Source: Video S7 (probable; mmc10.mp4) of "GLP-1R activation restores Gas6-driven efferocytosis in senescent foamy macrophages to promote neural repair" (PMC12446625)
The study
The authors ask how taking up myelin debris affects macrophages, including their handling of apoptotic cells (efferocytosis), and test the roles of the GLP-1 receptor agonist exendin-4 and the protein Gas6.

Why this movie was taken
It belongs to a live-imaging series of primary mouse bone marrow-derived macrophages co-cultured with apoptotic mouse cortical neurons (made apoptotic with staurosporine). The series compares control, myelin debris, debris plus exendin-4, the same with Gas6 knockdown, and knockdown plus recombinant Gas6. This file is probably the control, but that is not certain. Imaging is label-free optical diffraction tomography: there are no fluorescent markers, and grey levels reflect optical (refractive index) contrast. Single panel; printed clock (h:min:s) from 00:00:00 to 01:20:00; about 21 distinct frames, so roughly 4 min apart (inferred). Scale bar 5 µm.

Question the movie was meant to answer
What happens between the macrophages and the apoptotic material near them over 80 min, and when?

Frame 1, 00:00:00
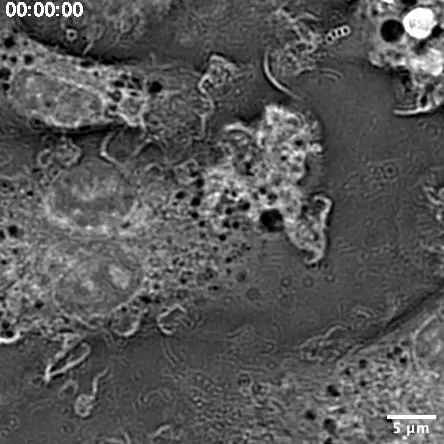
Macrophages clear dying cells by efferocytosis. Receptors recognise phosphatidylserine exposed on the apoptotic surface, partly through bridging proteins such as Gas6, which links it to TAM receptors like Axl and MerTK (PMC5686386). Actin then pushes membrane around the target, and the sealed phagosome matures by fusing with lysosomes. The wider study asks whether a load of myelin debris impairs this and whether exendin-4, acting through Gas6, restores it; this file may be the untreated baseline.

At the start, the macrophages are well spread and look alive. A broad one holds two intact nuclei about 9 µm across, so it is either binucleate or two overlapping cells, and a more compact neighbour lies just above it. Their cytoplasm is full of dark, low-index vesicles, probably fluid-filled endosomes or macropinosomes, and curved membrane folds suggest ruffling at their margins. On one side, the broad cell's granular cytoplasm runs without a clear boundary into a dense, ragged lobe over 10 µm long. Its vesicles and folded rim suggest that it is part of the macrophage, piled up where the cell protrudes, although without markers attached apoptotic debris cannot be excluded. Another cell holds a very dense round body about 3 µm wide beside a vacuole of about 2.5 µm, possibly cargo taken up earlier. I see no clearly separate target in contact with a macrophage yet.

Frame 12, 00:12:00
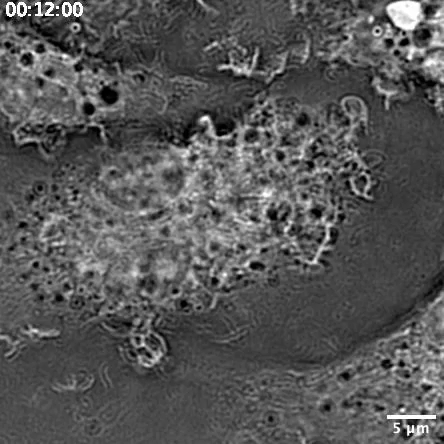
The broad macrophage is migrating, with the ragged lobe as its leading end. By 4 min the lobe has smoothed into granular, vesicle-rich cytoplasm continuous with the cell body, and it then broadens as its front advances several micrometres. Both nuclei follow at roughly 0.5 µm/min, which favours one binucleate cell. Actin polymerisation at the front and myosin contraction behind probably drive this, and the folded membrane along the leading edge fits continued ruffling and fluid uptake. The nuclei are less distinct at 12 min, perhaps because the cell has thickened or the focus has shifted.

The movement is the cell's own: the compact upper-left neighbour slides about 2 µm the opposite way, while a vacuole near its front reaches about 2 µm across by 8 min.

At 4 min the broad cell's lobe reaches up to the neighbour holding the dense body, then its thick part pulls back without visible transfer of cargo. That body becomes angular but stays dense inside its host, so I see neither a clear new engulfment nor clear degradation. The probing could be a search for targets or ordinary motility.

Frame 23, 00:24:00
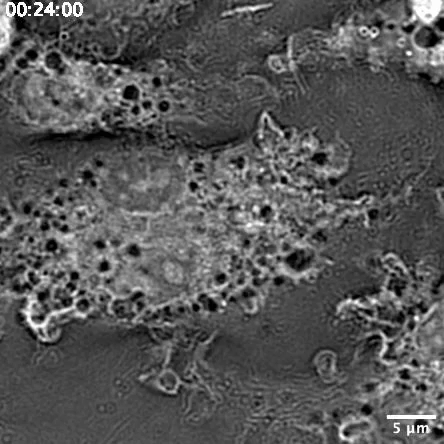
The broad macrophage has stopped migrating and now seems to be sampling its surroundings. Both nuclei stay almost in place, its front makes no net advance, and folds and spikes appear on several sides instead of at one leading edge. These protrusions are replaced between frames, so actin is remodelling within 4 min. The neighbours do the same: at 20 min the upper-left cell throws a ruffled, vesicle-rich extension some 8–10 µm over its lamella, and by 24 min it has withdrawn, while the lower-right cell has raised tall folds facing the broad cell.

Dark vesicles about 1 µm wide become more distinct at the broad cell's periphery, and by 24 min a vacuole about 3 µm across sits near its front. Low index suggests fluid rather than lipid droplets or dense cargo. Macropinosomes sealing from ruffles and then fusing would fit, though I cannot see a single one close, and flattening or a focal shift could also sharpen vesicles and nuclei.

The dense body in the upper-right neighbour stays dense as it moves partly out of view. From 20 min the edge of a second dense mass enters the field just behind the upper-left cell, too little of it yet to identify. I see no apoptotic corpse being engulfed.

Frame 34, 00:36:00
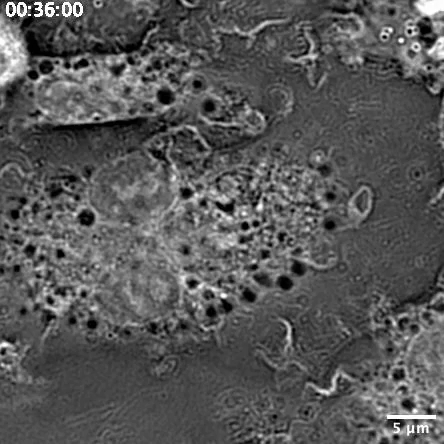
The broad macrophage is still sampling in place, and fluid uptake now looks more convincing. Both nuclei shift only about 1–2 µm and its thick front makes no net advance. Cup-like folds 3–4 µm across rise beside the upper nucleus at 28 min and are replaced by 32 min, while the irregular vacuole near the front rounds to about 2.5 µm. It then gives way to a row of vacuoles 1.5–2 µm wide. This would fit macropinosomes shrinking or dividing as they mature, but 4 min sampling cannot link individual ones. Folds over the smooth areas beyond the thick cytoplasm suggest thin lamellae there, so the macrophages probably reach farther than their granular bodies.

The upper-left neighbour is creeping forward. Its nucleus advances 2–3 µm, all of it by 32 min, before vesicle-rich cytoplasm surges several micrometres into the thin lamella between 32 and 36 min, so the body moves ahead of this protrusion rather than being drawn along by it. The dense rounded mass behind it comes further into view at about the same pace, its edge moving in by over 1 µm. It could be an apoptotic target or another rounded cell, and may be adhering to the macrophage or moving by itself. No cup encloses it, so I see no engulfment.

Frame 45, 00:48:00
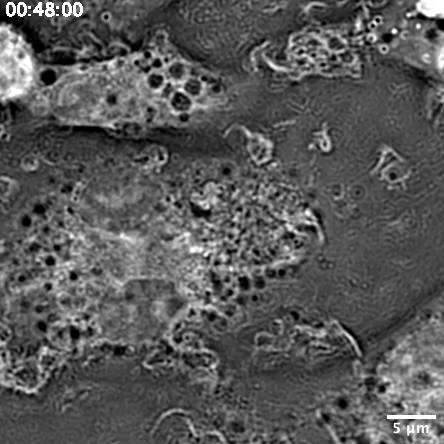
The macrophages are still turning over their membrane, and this time the vacuole changes are clearest in the upper-left cell. Its forward extension proved short-lived: vesicle-rich cytoplasm had pulled back several micrometres by 40 min and re-advanced only partly. Two clear vacuoles about 2 µm wide sit near its front at 40 min. By 48 min a cluster of about five occupies that region, some with grainy interiors. Incoming fluid-filled endosomes that fuse or receive lysosomal contents could look like this, though grains lying above or below them could too.

In the broad macrophage, the row of front vacuoles persists at 40 min and is mostly about 1 µm wide by 48 min, as expected if macropinosomes shrink while exporting salt and water, as macrophage macropinosomes are known to do (PMC9203271). Its front slips back 1–2 µm, while tall ruffles rise along its lower margin by 48 min.

The upper-left cell's rear now meets the dense rounded mass. A narrow gap separates them at 40 min, but by 44–48 min vesicle-bearing cytoplasm touches the mass, with a vacuole 1.5–2 µm wide at the contact. The mass has continued inward about 1 µm, still keeping up with the cell. No cup surrounds it, so contact has not visibly become engulfment.

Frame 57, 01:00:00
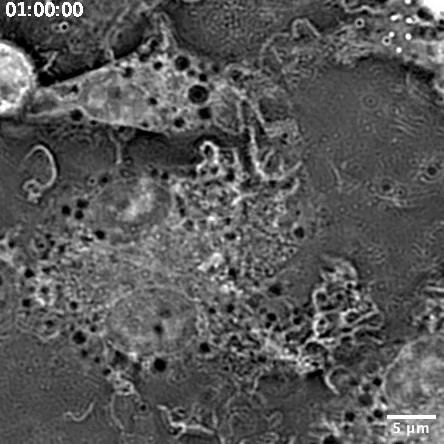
The upper-left macrophage is moving away from the dense rounded mass rather than engulfing it. Its nucleus advances about 2–3 µm, mostly after 56 min, while its rear narrows to a thin tail that still reaches the mass. This could be rear contraction against lingering adhesion, but no cup forms. Its grainy vacuole cluster gives way to a few larger, clear ones by 52 min, then one about 2 µm wide among smaller vesicles. Fusion followed by shrinkage or division would fit, though focus also changes which vacuoles are visible.

The broad macrophage stays in place but switches where it protrudes. A ring-like fold about 4 µm across, probably a macropinocytic cup, stands at its front at 52 min and is gone by 56 min; I cannot tell whether it sealed. By 60 min, vesicle-rich cytoplasm has extended several micrometres toward the lower-right neighbour, tipped with dense ruffles, while other folds reach the upper-left cell's front. The row of front vacuoles has dispersed. Cell-to-cell probing is evident, but not corpse uptake.

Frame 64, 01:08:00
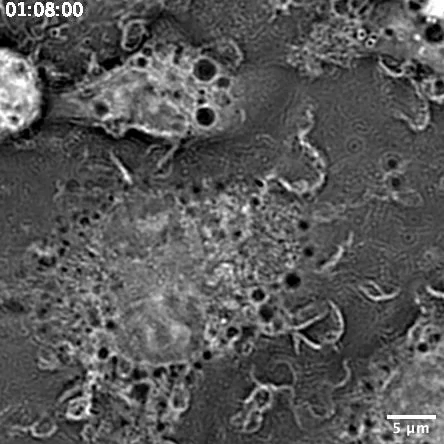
The upper-left macrophage keeps pulling away from the dense rounded mass while its vacuoles reorganise. Its nucleus advances about another 3 µm, and a thin, faintly fibrous tail still points back to the mass, as expected if rear adhesions are slow to release. At its front, the tall folds are gone by 64 min and several closely packed vacuoles appear; by 68 min two clear ones about 2–2.5 µm wide predominate behind a smooth lamella. Macropinosome fusion probably contributes, although no merger is caught and focus may hide some vacuoles. The mass, about 8 µm across along its visible side, contains small vesicles, so it could be a rounded cell rather than a corpse.

The broad macrophage's extension toward the lower-right neighbour was only a probe: it has withdrawn by 64 min. Vesicle-rich cytoplasm then spreads below the lower nucleus, and by 68 min the cytoplasm opposite the original front has drawn in by about 3 µm, so the cell becomes more compact and is probably redistributing its body along the line of its nuclei. A curved, possibly macropinocytic fold about 4–5 µm across stands at its lower-right edge, near vacuoles about 1.5 µm wide. No engulfment is visible.

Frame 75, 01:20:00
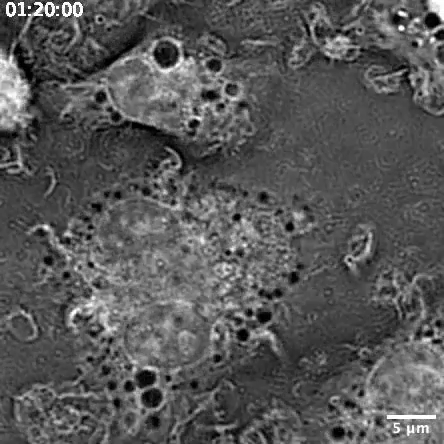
The upper-left macrophage has largely halted, while its rear attachment loosens. Its nucleus makes little net advance, but the fibrous tail, still reaching the mass at 72 min, becomes loose and granular by 76 min, and by 80 min only thin strands and lamella point toward it. The gap now widens mainly because the mass itself recedes by over 1 µm after 72 min, as would fit a weakening bond or independent movement. Full detachment is not clear. At the cell's front, vesicle-rich cytoplasm fills part of the lamella after 76 min. The two front vacuoles give way to many smaller ones, then a vacuole about 3 µm wide stands beside the nucleus; fusion is plausible but not caught.

The broad macrophage also stays put. The large lower-right fold is gone by 72 min, and short-lived ruffles follow on other sides. A vacuole over 2 µm wide appears below the lower nucleus, with two touching ones there by 80 min, which could be merging or dividing.

Over 80 min, then, I see motility, membrane turnover and probable macropinocytosis, but no corpse engulfment. Without an identified apoptotic target, this cannot measure efferocytic capacity.

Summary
Macrophages survey their surroundings with actin-driven lamellae and ruffles. Ruffles can close into macropinosomes, which fuse and shrink as they mature (PMC9630563). Efferocytosis also uses actin, but requires recognition of an apoptotic surface, partly through Gas6 bridging to TAM receptors (PMC5686386).

Here the broad macrophage, probably binucleate, advanced behind a ruffled lobe until about 12 min, then mostly stayed in place. It kept ruffling on changing sides, sent out a short-lived probe toward its lower-right neighbour at 60 min, gone by 64 min, and became more compact by 68 min. The upper-left macrophage crept forward from about 20 min, throwing out extensions at 20 and 36 min that soon withdrew. A dense rounded mass came into view behind it and kept pace until about 48 min. The cell then pulled away, mainly between 56 and 68 min, leaving a thin tail that had loosened by 80 min. Vacuoles changed between frames throughout, ending with one about 3 µm wide beside the upper-left nucleus and two touching ones in the broad cell. Macropinocytosis is the likeliest source, but no cup was seen to seal and no fusion was caught.

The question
The movie answers this partly. Macrophages contact one another and possible targets, but I see no corpse engulfed in 80 min. The dense mass behind the upper-left cell enters the field at 20 min, is touched by vesicle-bearing cytoplasm at 44–48 min, and never acquires a visible cup; after 56 min only a tail links them, and that loosens by 76–80 min. In another movie of this series a macrophage appears to spread over and largely enclose a neighbouring body about 9 µm wide between 12 and 28 min, so wrapping on that scale can be recognised with this contrast. The upper-right cell already held a dense body at 0 min, perhaps earlier cargo; it stays dense while visible, but much of it leaves the field. No target is confirmed as apoptotic and the treatment is uncertain, so absent uptake here says nothing about efferocytic capacity.

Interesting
1. The broad cell's nuclei move apart, from roughly 9 µm between centres at 0 min to 10 µm at 40 min and nearly 12 µm at 60 min, with little change after that. This could mean reshaping of one binucleate cell, or two overlapping cells separating. The shift is fairly clear, its cause uncertain. Membrane and nuclear dyes with three-dimensional imaging would distinguish them.

2. Small, very dense round bodies lie in the upper-right cell for most of the movie. They look ringed in some frames and solid in others, as expected if they move through focus. They could be lipid droplets or dense lysosomal contents; I am fairly confident that they are real, but not of their identity. Neutral-lipid and lysosome dyes would test this.

3. The upper-left cell holds a vacuole about 2 µm wide already at 8 min, before the dense mass is in view, then several around 48–68 min as contact gives way to separation. Ongoing macropinocytosis is therefore likelier than a response to the mass, though slowed endosome shrinkage is possible. The vacuoles are clear, any link to the mass weak. Fluorescent dextran pulses would test fluid uptake, and blocking macropinocytosis with EIPA would test dependence; annexin V would show whether the mass is apoptotic.

